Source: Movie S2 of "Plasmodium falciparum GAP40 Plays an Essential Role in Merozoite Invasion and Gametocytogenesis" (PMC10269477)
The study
The authors tag GAP40, a membrane protein of the glideosome (the parasite's actomyosin motor complex), with a glmS ribozyme in cultured blood-stage P. falciparum. Adding glucosamine (GlcN) lowers the amount of GAP40. They test what the protein does in the parasite's life in human red blood cells.

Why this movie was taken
It is the GlcN-treated (GAP40 knockdown) recording; Movie S1 is the mock-treated control. Purified mature schizonts (late parasites containing merozoites, about half segmented) were filmed live with red blood cells on a confocal microscope. Single panel: transmitted light in grey, with blue for parasite nuclei (Hoechst 33342). The methods mention Hoechst only for mock-treated cultures, but the legend states it for this movie. The printed clock runs from 00:00:24.667 to 00:06:56.734, about 1.3 s per frame if evenly spaced; the legend mentions 30 min of observation. Scale bar 5 µm.

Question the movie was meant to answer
How do GlcN-treated parasites behave during the recording, and how, if at all, do they and the surrounding red blood cells interact?

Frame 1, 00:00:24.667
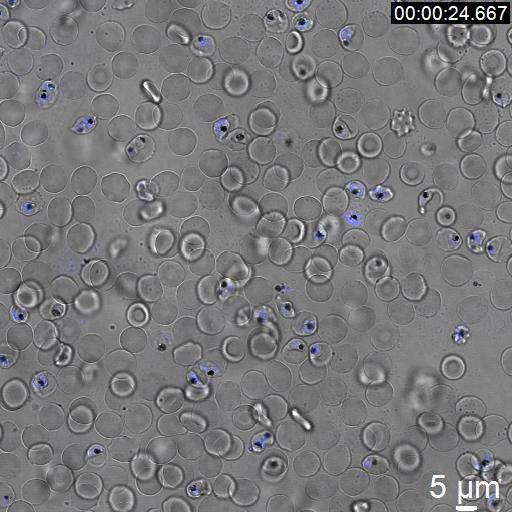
The system is the end of *P. falciparum*'s blood-stage cycle. A schizont inside a red cell divides its nuclei and cytoplasm into merozoites, around a residual body where haemozoin, the crystal left from haemoglobin digestion, collects. Normally, proteases then break the vacuole and red cell membranes, and the freed merozoites attach to new red cells, deform them and enter within about a minute. Entry is driven by the glideosome, an actomyosin motor anchored in the inner membrane complex. GAP40 belongs to that anchor, but in *Toxoplasma* it is also needed to build daughter cells, so its loss could impair merozoite formation, release or invasion.

At this point most parasites are still enclosed. Hoechst-labelled nuclei surround compact dark haemozoin inside host cells, many shrunken or distorted, among abundant smooth uninfected red cells. Stages are mixed, and segmentation is hard to judge at this scale. One parasite looks like a rosette of lobes with nuclei, probably merozoites clustered after losing, or about to lose, their host envelope. Elsewhere, pigment with scattered nuclei or no clear host outline suggests some cells ruptured before this frame. One uninfected-looking cell is spiky; echinocytosis can follow merozoite contact, but also occurs in stored blood, so it does not establish invasion.

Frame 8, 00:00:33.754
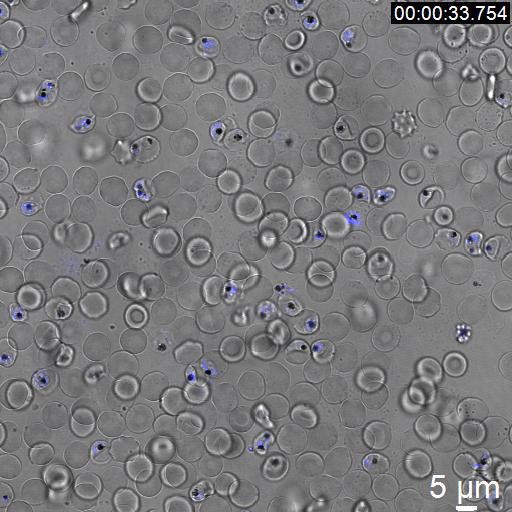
No parasite visibly ruptures or enters a new red cell over these nine seconds. The schizonts that can be followed keep their nuclei gathered around haemozoin inside the same host outlines. Normal egress is explosive, scattering merozoites within about a second, so this is a quiet interval, though far too short to show a block.

The rosette is the most informative parasite: it turns slightly and its lobes look crisper, yet they stay bound around the pigment. Either a thin envelope still holds the merozoites or they remain attached to one another or the residual body; the images cannot separate these. The exposed-looking cluster of nuclei also stays together, with no merozoites seen leaving it.

Red cells are mainly settling and drifting. Two schizonts gain Hoechst signal as they sink into focus, too quickly for DNA synthesis. A crenated red cell comes to rest against an infected cell, already spiky once resolved, so its spikes cannot be attributed to that contact.

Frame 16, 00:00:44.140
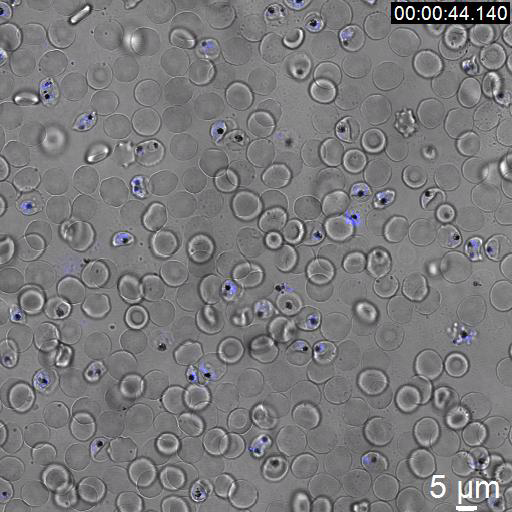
The rosette comes apart, the first dispersal of merozoites in this recording, and it does so in steps. One merozoite juts from the cluster by about 36 s, a Hoechst-labelled one sits apart from it at about 40 s, and the rest opens between about 43 and 44 s, widening from roughly 4 to 6 µm around the pigment. The rosette is smaller than a red cell and no host outline surrounds it beforehand, so the red cell membrane had probably already gone. What gives way now is more likely whatever still held the naked merozoites together: a remnant of vacuole membrane, the residual body or their own stickiness. The images cannot separate these, and some merozoites may still be attached.

This parasite therefore seems to have completed segmentation under GlcN and lost its host cell, although the rupture of that cell was not filmed and how much GAP40 the parasite retained is unknown. Release is thought to rely on proteases and host-membrane mechanics more than on the glideosome, so invasion is the more direct test of the motor. No red cell near the merozoites visibly deforms or is entered yet.

The other schizonts that can be followed remain enclosed, and a few more infected cells have settled into focus.

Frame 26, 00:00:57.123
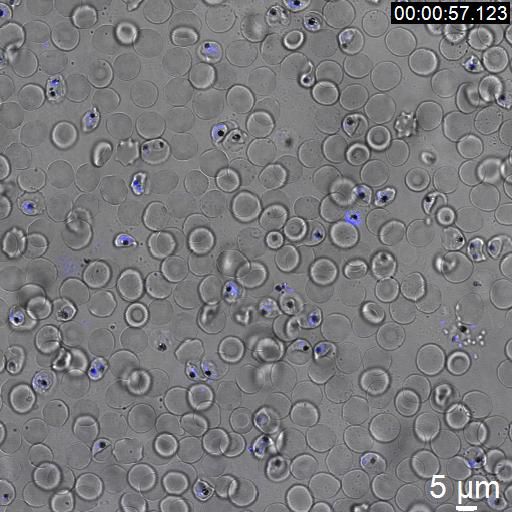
The released merozoites separate from one another, so this parasite had finished segmenting into individual daughters. The patch opens most between about 44 and 47 s, from roughly 6 to 9 µm, then spreads more slowly. By 57 s, discrete refractile bodies of merozoite size, several with Hoechst signal, lie over about 10-11 µm around the remaining pigment. This weakens the idea that most were still tethered to the residual body. The fast first phase may reflect stored tension or pressure, and the slower one diffusion and flow; neither needs the glideosome. One labelled body with a dark grain has already stopped moving beside the pigment and probably rests on the chamber floor. Hoechst looks weaker in many of the others, probably because they float outside the confocal plane, though some dots could be membrane vesicles.

A few of these bodies now line the edge of the nearest red cell. They may be attached or merely resting there: its outline shows no clear indentation, and no entry is seen. Ten-odd seconds after release is too early to call invasion failed.

No second schizont visibly ruptures; the others mainly turn or settle.

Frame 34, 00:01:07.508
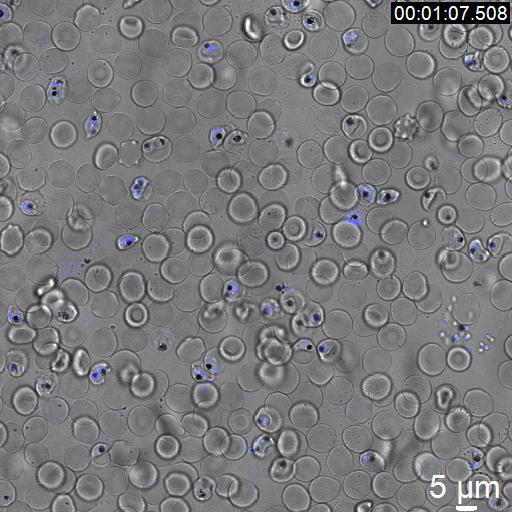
The freed merozoites keep spreading, only slowly, with no sign yet of engaging a red cell. The patch widens by a few micrometres in ten seconds, and one small group now lies clear of the pigment, which stays nearly in place. This pace fits Brownian motion and weak flow carrying merozoites that cannot swim. Several bodies, including that outlying group, show Hoechst signal again, which supports the earlier view that the dimming was focal and that many of these bodies are nucleated merozoites rather than vesicles.

The nearest red cell still has a few bodies close to its edge, but its outline stays smooth and round, without the indentation that strong merozoite attachment usually causes within seconds. About 25 s after release, this hints at weak engagement, but one cluster with few contacts cannot tie that to GAP40.

No other schizont visibly ruptures. One infected cell's nuclear signal fades while its outline and pigment persist, probably through tilting or a focus change. Elsewhere red cells tumble and stack as they settle.

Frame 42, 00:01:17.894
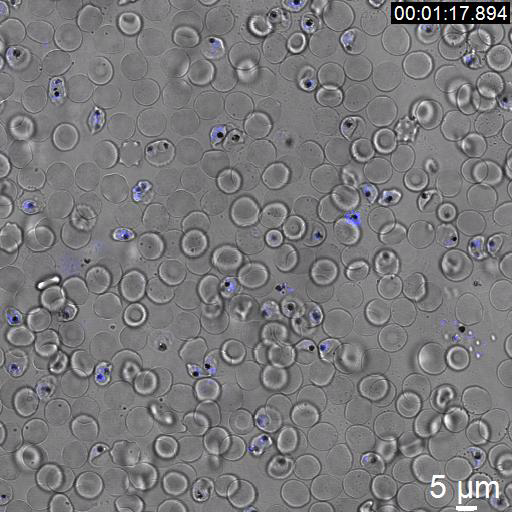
A freed merozoite makes the first clear contact with a red cell but does not hold on. From about 1:09 to 1:17 a refractile merozoite rests against the rim of the nearest red cell, slides along it and then moves off, about half a minute after release. The rim stays smooth, without the dent and wrapping expected of a strongly engaged merozoite. In other work, merozoites that go on to invade usually deform their target strongly, whereas most that fail deform it weakly or not at all (PMC4344246), so this contact looks unproductive. One glancing contact cannot say why.

The other Hoechst-positive bodies stay in a loose patch around the pigment and mostly shift relative to one another, without appreciable further spread. Some are less visible, probably because they left focus, since no nucleus appears inside a host cell. The nearest red cell looks slightly oval at the end, with a smooth outline, which fits tilting better than deformation.

The compact, exposed-looking nuclear cluster also stays together against its red-cell neighbour, without dispersing or entering it. No second schizont ruptures. A sinking red cell tilts against the crenated cell, but with no Hoechst-labelled body at the contact, this is probably sedimentation.

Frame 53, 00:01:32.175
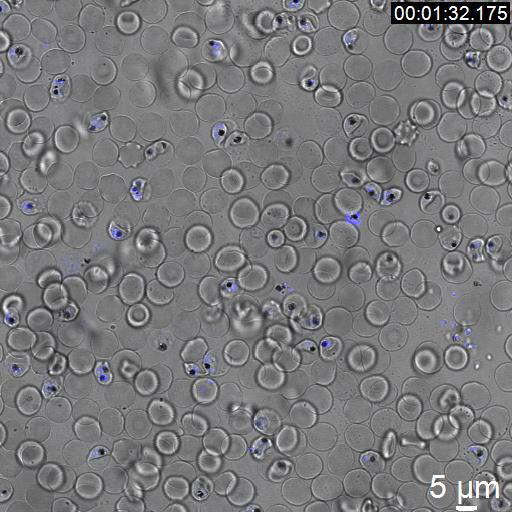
The freed merozoites, now out for about 50 seconds, begin to divide into those that have come to rest and those still floating. Several Hoechst-labelled bodies beside the pigment now keep exactly the same places, as cells lying on the chamber floor would, while refractile bodies without clear Hoechst signal continue to jiggle and drift. The patch as a whole spans only about 14 µm, little more than before, so gravity and weak Brownian motion are enough to explain it, without any parasite motility. The neighbouring red cells keep smooth outlines, and the one that looked oval is round again, supporting tilting. Contacts remain few, so an attachment or motor defect is still only a possibility.

No second schizont ruptures. Two spindle-shaped infected cells broaden as they turn, one showing its parasite at one side of a wider host outline, so some of the "shrunken" hosts described at the start were probably flattened cells seen edge-on. The exposed-looking nuclear cluster stays compact.

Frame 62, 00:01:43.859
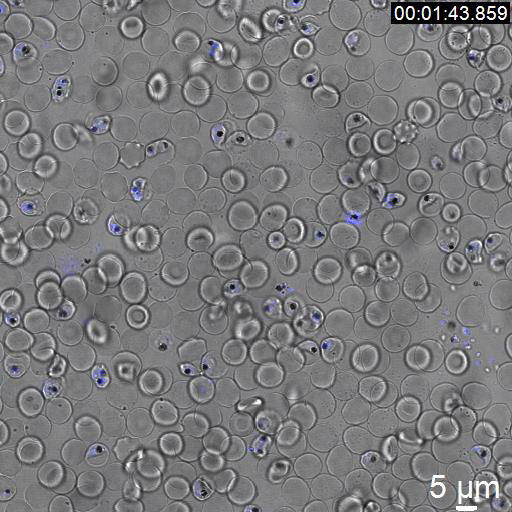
More of the freed merozoites land. On the far side of the patch, two Hoechst-positive bodies appear at about 1:37-1:38, where only refractile bodies without clear Hoechst signal had drifted before, and they then hold their positions. They are therefore probably nucleated merozoites that sank to the chamber floor and into the confocal plane, rather than vesicles. The labelled bodies now span about 15 µm, while the unlabelled refractile ones between them still move, so Hoechst here mainly marks the merozoites that have settled. A settled merozoite cannot swim to a red cell, so its chance of invading depends on a red cell landing on it.

The nearest red cell keeps its smooth, round outline, without a dent, entering nucleus or the spiking that often follows invasion. In other *P. falciparum* films, merozoites that invade usually begin within a minute or so of release, so this group's chance is narrowing. Poor engagement is plausible, but sparse neighbours and out-of-focus contacts could also explain it.

No second schizont visibly ruptures. The compact exposed-looking cluster stays fixed between its red cells, and the remaining changes look like tilting and settling.

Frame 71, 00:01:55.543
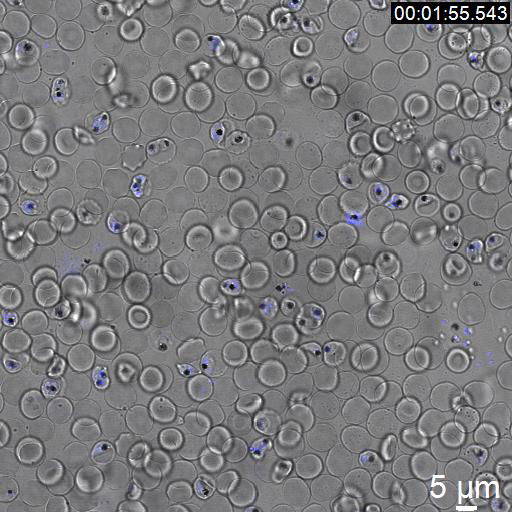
A released merozoite attaches to the rim of the nearest red cell. From about 1:48 a refractile, merozoite-sized body sits on the cell's shoulder and stays there to the end of this interval, about 65-75 seconds after release, shifting a little along the rim while others pass by. Hoechst signal flickers at the contact, which supports a nucleated merozoite. The red cell answers with nothing visible: its rim stays smooth, with no dent, wrapping or spiking. Adhesion without deformation fits a merozoite that binds but cannot pull on the membrane, because deformation normally needs the actomyosin motor (PMC4344246), but weak ligand binding or lost competence would look the same.

The other Hoechst-positive bodies form two groups, one near the pigment and one farther along the patch. Most of them keep their places, as settled cells do, while the unlabelled refractile ones still jiggle.

No second schizont visibly ruptures. Beside the exposed-looking cluster, a narrow infected cell rolls over within seconds and shows Hoechst-labelled nuclei around its pigment inside an intact, rounded host, again an edge-on cell rather than a shrunken one. The cluster itself stays compact and fixed between its red cells, which suggests its contents are held together or stuck there.

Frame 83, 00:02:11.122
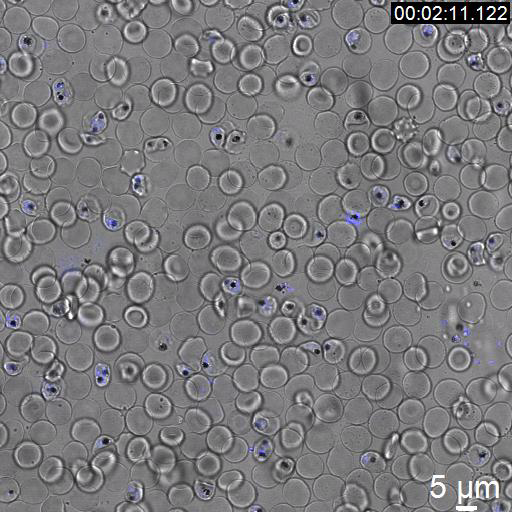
The merozoite attached to the nearest red cell stays on its rim throughout this interval, more than 20 seconds after it arrived and about 90 seconds after release. It follows the cell's small movements, so it is probably bound rather than merely close, yet the rim beside it stays smooth and no entry begins. Attachment is therefore possible for at least one of these merozoites, and the failure lies after first binding.

The settled Hoechst-labelled bodies keep their places, near the pigment and on the far side, while a few unlabelled ones still drift. In the last few seconds a blurred body, probably a cell sinking edge-on, arrives beside the pigment; it lies outside the focal plane, so its shape says nothing about attachment.

Elsewhere, faint Hoechst signal lies with a dark grain inside an irregular red cell beside two infected cells. Pigment takes many hours to form, so this is an older parasite in a tilted host, not a fresh entry.

No second schizont visibly ruptures. One irregular infected cell turns to show an oval host with its nuclei still enclosed, and another loses Hoechst signal without scattering merozoites, probably by tilting or leaving focus.

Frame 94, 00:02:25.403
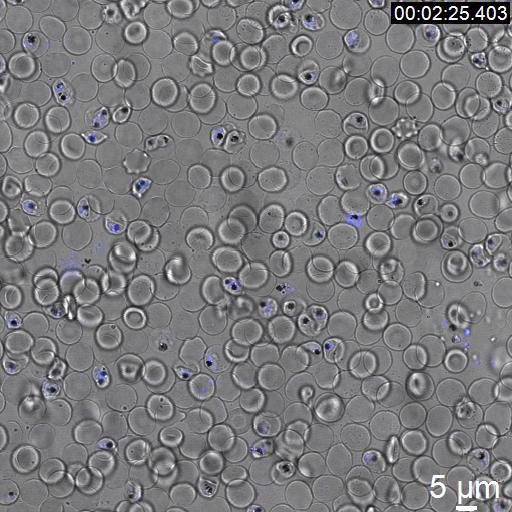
The attached merozoite keeps its hold on the nearest red cell, now about 35 seconds after contact began and 105 seconds after release, and still no dent, wrapping or entry follows. From about 2:17 a second refractile body comes to lie at the rim of the neighbouring broad red cell, which also stays smooth. More than one merozoite can thus reach and stay beside a red cell without provoking a response. That makes lack of encounters a weaker explanation, although free *P. falciparum* merozoites lose invasive capacity within minutes and both contacts are late.

The blurred body that reached the pigment sharpens into a tilted cell overlapping a red cell. It shows compact pigment of its own, so it is already infected and offers no fresh target. The settled Hoechst-positive merozoites beside it do not move.

Away from this release, an angular red cell next to an infected cell now shows knobs at its corners. With no Hoechst-labelled merozoite visible on it, and angularity already present, this is probably ordinary crenation coming into focus.

No second schizont visibly ruptures. The exposed-looking cluster remains compact, while several infected cells merely roll, gaining or losing nuclear signal.

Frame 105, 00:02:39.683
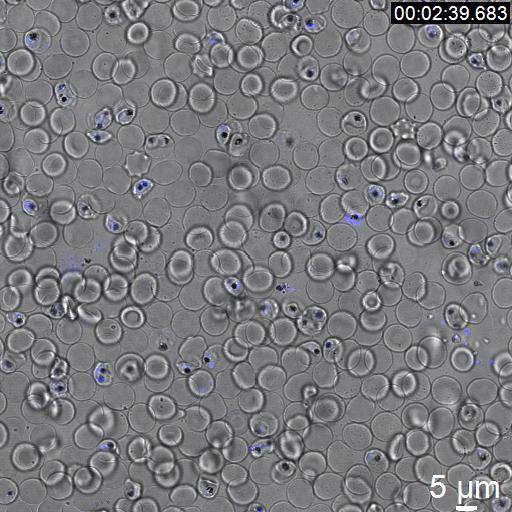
Attachment without invasion continues. About two minutes after release, the first attached merozoite still sits on the rim of the nearest red cell, moving with that cell as it shifts slightly, and the second body stays beside the neighbouring broad cell. From about 2:27 another merozoite-sized refractile body hovers within the outline of the broad, faint red cell beyond the pigment, probably on its surface, where it jiggles without leaving. None of the three cells dents, spikes or gains a labelled nucleus inside. A merozoite that kept jiggling there would be only loosely held, as in weak first binding rather than a tight junction.

The infected cell that sank beside the pigment now shows its parasite clearly inside an intact outline. Its haemozoin takes many hours of haemoglobin digestion to build up, so this is not a new invasion.

No second schizont visibly ruptures. A rounded outline that seems to hold two separate pigment masses is two infected cells pressed together, one having sunk against the other earlier, and both stay intact. The exposed-looking nuclear cluster remains compact.

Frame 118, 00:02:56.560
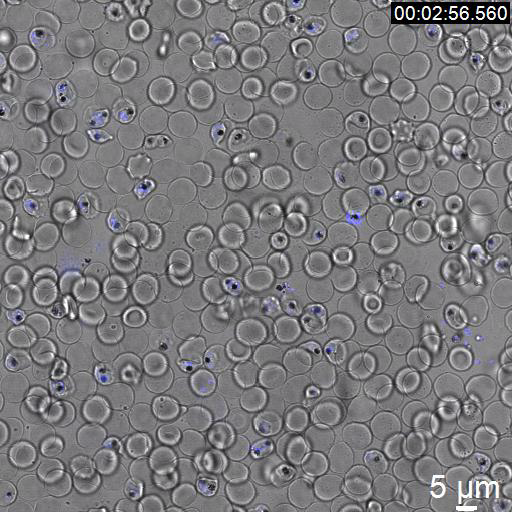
The first attached merozoite stays at the rim of the nearest red cell, now more than a minute after it bound and about two and a quarter minutes after release. It dims for a few frames near 2:51-2:54, while Hoechst signal marks the same part of the rim, then is visible again. The rim never dents. The bodies at the neighbouring broad cell and over the faint cell beyond the pigment also remain without a response. Long contact with no deformation resembles merozoites whose motor or early ligand binding has been blocked in other work (PMC4344246); the movie cannot tell these apart, and age alone could also explain it.

At about 2:40 another Hoechst-labelled merozoite settles in the open space beside the nearest red cell and then stays fixed. The labelled bodies around the pigment have not moved either, so what looks like a loose patch of drifting merozoites is now mostly a set of cells lying on the floor.

A red cell sinks edge-on over the neighbouring broad cell; its narrow, blurred profile is orientation, not deformation by a merozoite.

No second schizont visibly ruptures. The exposed-looking nuclear cluster remains compact, and other infected cells only turn or shift focus.

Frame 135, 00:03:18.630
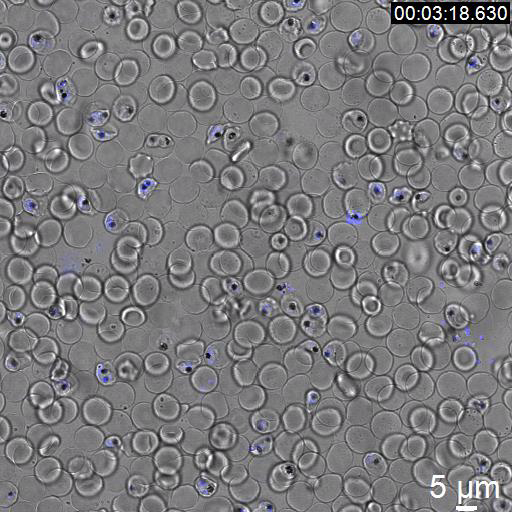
The long contact at the nearest red cell ends without invasion. The attached merozoite stays on the rim until about 3:03, some 75 seconds after it arrived. At that time a Hoechst-positive body becomes fixed at the edge of the same cell, so the merozoite probably slid down to the chamber floor beneath the rim. The cell keeps its smooth, round outline throughout, without a dent, an internal ring-stage nucleus or spiking. The merozoite-sized body over the faint red cell beyond the pigment stays there too, still jiggling. At two minutes forty seconds after release, even normal merozoites would have lost much of their invasive capacity, so failures from now on add little evidence about GAP40.

The other Hoechst-positive bodies around the pigment do not move, as expected for settled cells.

The red cell that sank edge-on over its neighbour broadens by about 3:08, confirming a cell rolling flat rather than deformation by a merozoite.

No second schizont visibly ruptures. A small infected cell regains nuclear signal around its pigment as it turns or comes into focus, and the exposed-looking cluster stays compact against its red-cell neighbour.

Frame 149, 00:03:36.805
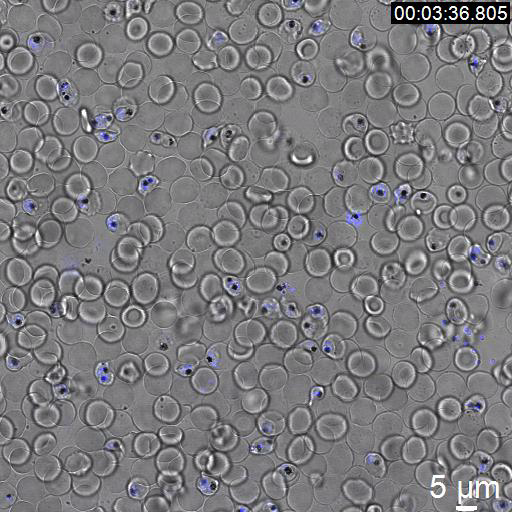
The merozoites from the observed release, now out for almost three minutes, have nearly all stopped moving. Their Hoechst-positive bodies keep the same places around the pigment, and two lie at the rim of the nearest round red cell, which stays smooth. Because they rest on the floor and the cell has drifted against them, this closeness is weak evidence of binding. One merozoite-sized body still jiggles over the faint red cell beyond the pigment, where it has stayed for about a minute, again without a dent.

By 3:34 blurred refractile material appears among these merozoites. It is probably a red cell sinking from above, because the settled bodies beneath it do not move, but it is not yet resolved.

Farther away, a faint Hoechst-positive smear lies beside blurred pigment. Both were already there at the start, and an infected cell now sinks next to them, so this is probably the remnant of a parasite that ruptured before the recording rather than a new release.

The schizonts that can be followed remain enclosed. One narrow infected cell broadens around its pigment, and uninfected-looking cells flip between edge-on and broad views, both probably by rolling. The exposed-looking cluster stays in place and undispersed.

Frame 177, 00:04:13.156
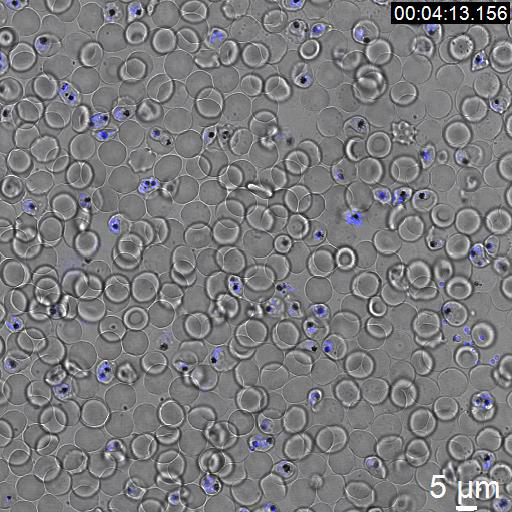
A fresh red cell lands on the settled merozoites and does not respond to them. The blurred material sharpens into a red cell standing on edge by about 3:48, which rolls flat between about 4:01 and 4:13. Once broad, it shows no pigment, so it is probably uninfected. It comes down over a Hoechst-labelled merozoite that was already lying fixed on the floor, and that nucleus now appears inside the cell's outline. This is overlap, not entry: the nucleus keeps its place while the cell rolls over it, and the membrane shows no dent. The parasite is by now about three and a half minutes old, so lost competence could explain its failure with or without GAP40.

The other settled merozoites keep their positions, and the body over the faint red cell beyond the pigment stays there without denting it. The nearest round red cell now has a bright inner crescent, probably tilt, with no sustained indentation.

No second schizont visibly ruptures. One irregular infected cell rounds into view with many nuclei still enclosed. The exposed-looking cluster looks somewhat brighter and broader, probably through focus or slight loosening, but sheds no merozoites.

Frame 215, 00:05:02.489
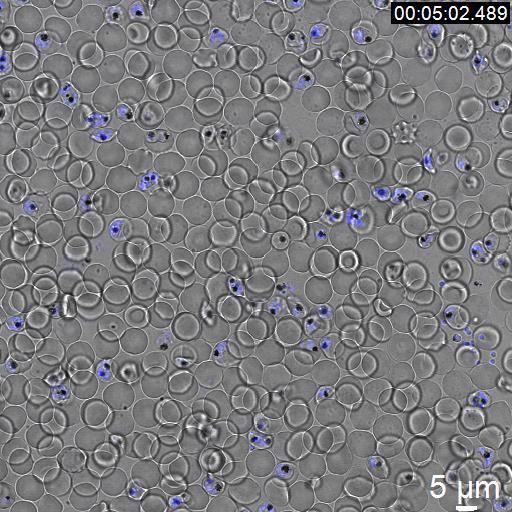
The released merozoites are now essentially immobile, more than four minutes after release. One last drifting Hoechst-positive body settles beside another by about 4:18, and every labelled body then holds its place. One of them shows through the red cell that rolled flat over it; it does not move with that cell's changing oval outline and the rim stays smooth, so the parasite lies beneath the cell on the floor rather than inside it. Over the faint red cell beyond the pigment, refractile bodies still jiggle, and two can be resolved there by about 5:01. They have stayed without denting it, so loose attachment persists where invasion does not. At this age they have probably lost most invasive capacity.

The exposed-looking nuclear cluster gains refractile flanks by about 4:30, then resolves into discrete nuclei around pigment beside a rounded membrane outline by 5:02. This could be its own host rolling or a neighbouring red cell sinking against it, so rupture of this parasite is uncertain. It sheds no merozoites. Beside it, a second pigmented parasite sharpens from a blur, probably sinking into focus. No second release is visible.

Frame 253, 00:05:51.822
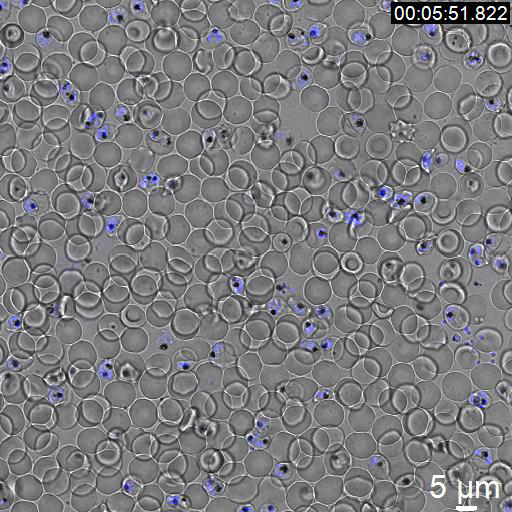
Nothing further happens between the released merozoites and the red cells, just over five minutes after release. Each Hoechst-positive body remains where it had settled, including the one beneath the flattened red cell, which still shows through that cell's smooth, slightly oval outline at 5:51. Its unchanged position, while the red cell shifts over it, again fits a merozoite stuck to the floor rather than one attached or entering. The two merozoite-sized bodies over the faint red cell beyond the pigment keep jiggling in place without denting it, so this contact has lasted more than three minutes. At this age, their inactivity says little about GAP40.

The rounded membrane beside the exposed-looking cluster narrows to an edge-on profile by about 5:27, while the nuclei stay compact around their pigment at one side. A neighbouring red cell rolling against the cluster is now somewhat more likely, but its own collapsed host remains possible. No merozoites leave it.

No second schizont visibly ruptures. Two narrow infected cells broaden with their nuclei still enclosed, again probably by turning.

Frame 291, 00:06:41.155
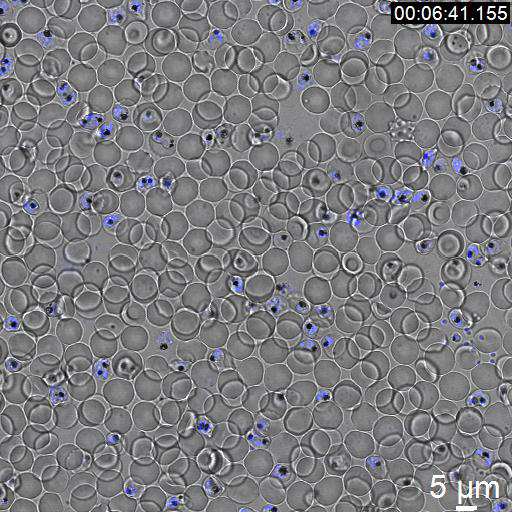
The merozoites from the observed release, now out for about six minutes, stay where they settled, and no red cell dents or is entered. The body beneath the flattened red cell has not moved, and that cell's outline stays smooth and slightly oval. The bodies over the faint red cell beyond the pigment remain as well, still jiggling at one edge of it, which fits a loose bond that never tightens. So late, neither finding says much about GAP40.

No second schizont visibly ruptures. One blurred, bright-edged infected cell resolves by about 5:59 into Hoechst-labelled nuclei around pigment and stays compact thereafter, so it probably turned or sank into focus. The infected cell beside the released merozoites rolls to a narrower profile with its nuclei retained. The exposed-looking cluster remains packed around its pigment, while its pigmented neighbour loses nuclear signal without scattering merozoites, again probably by tilting.

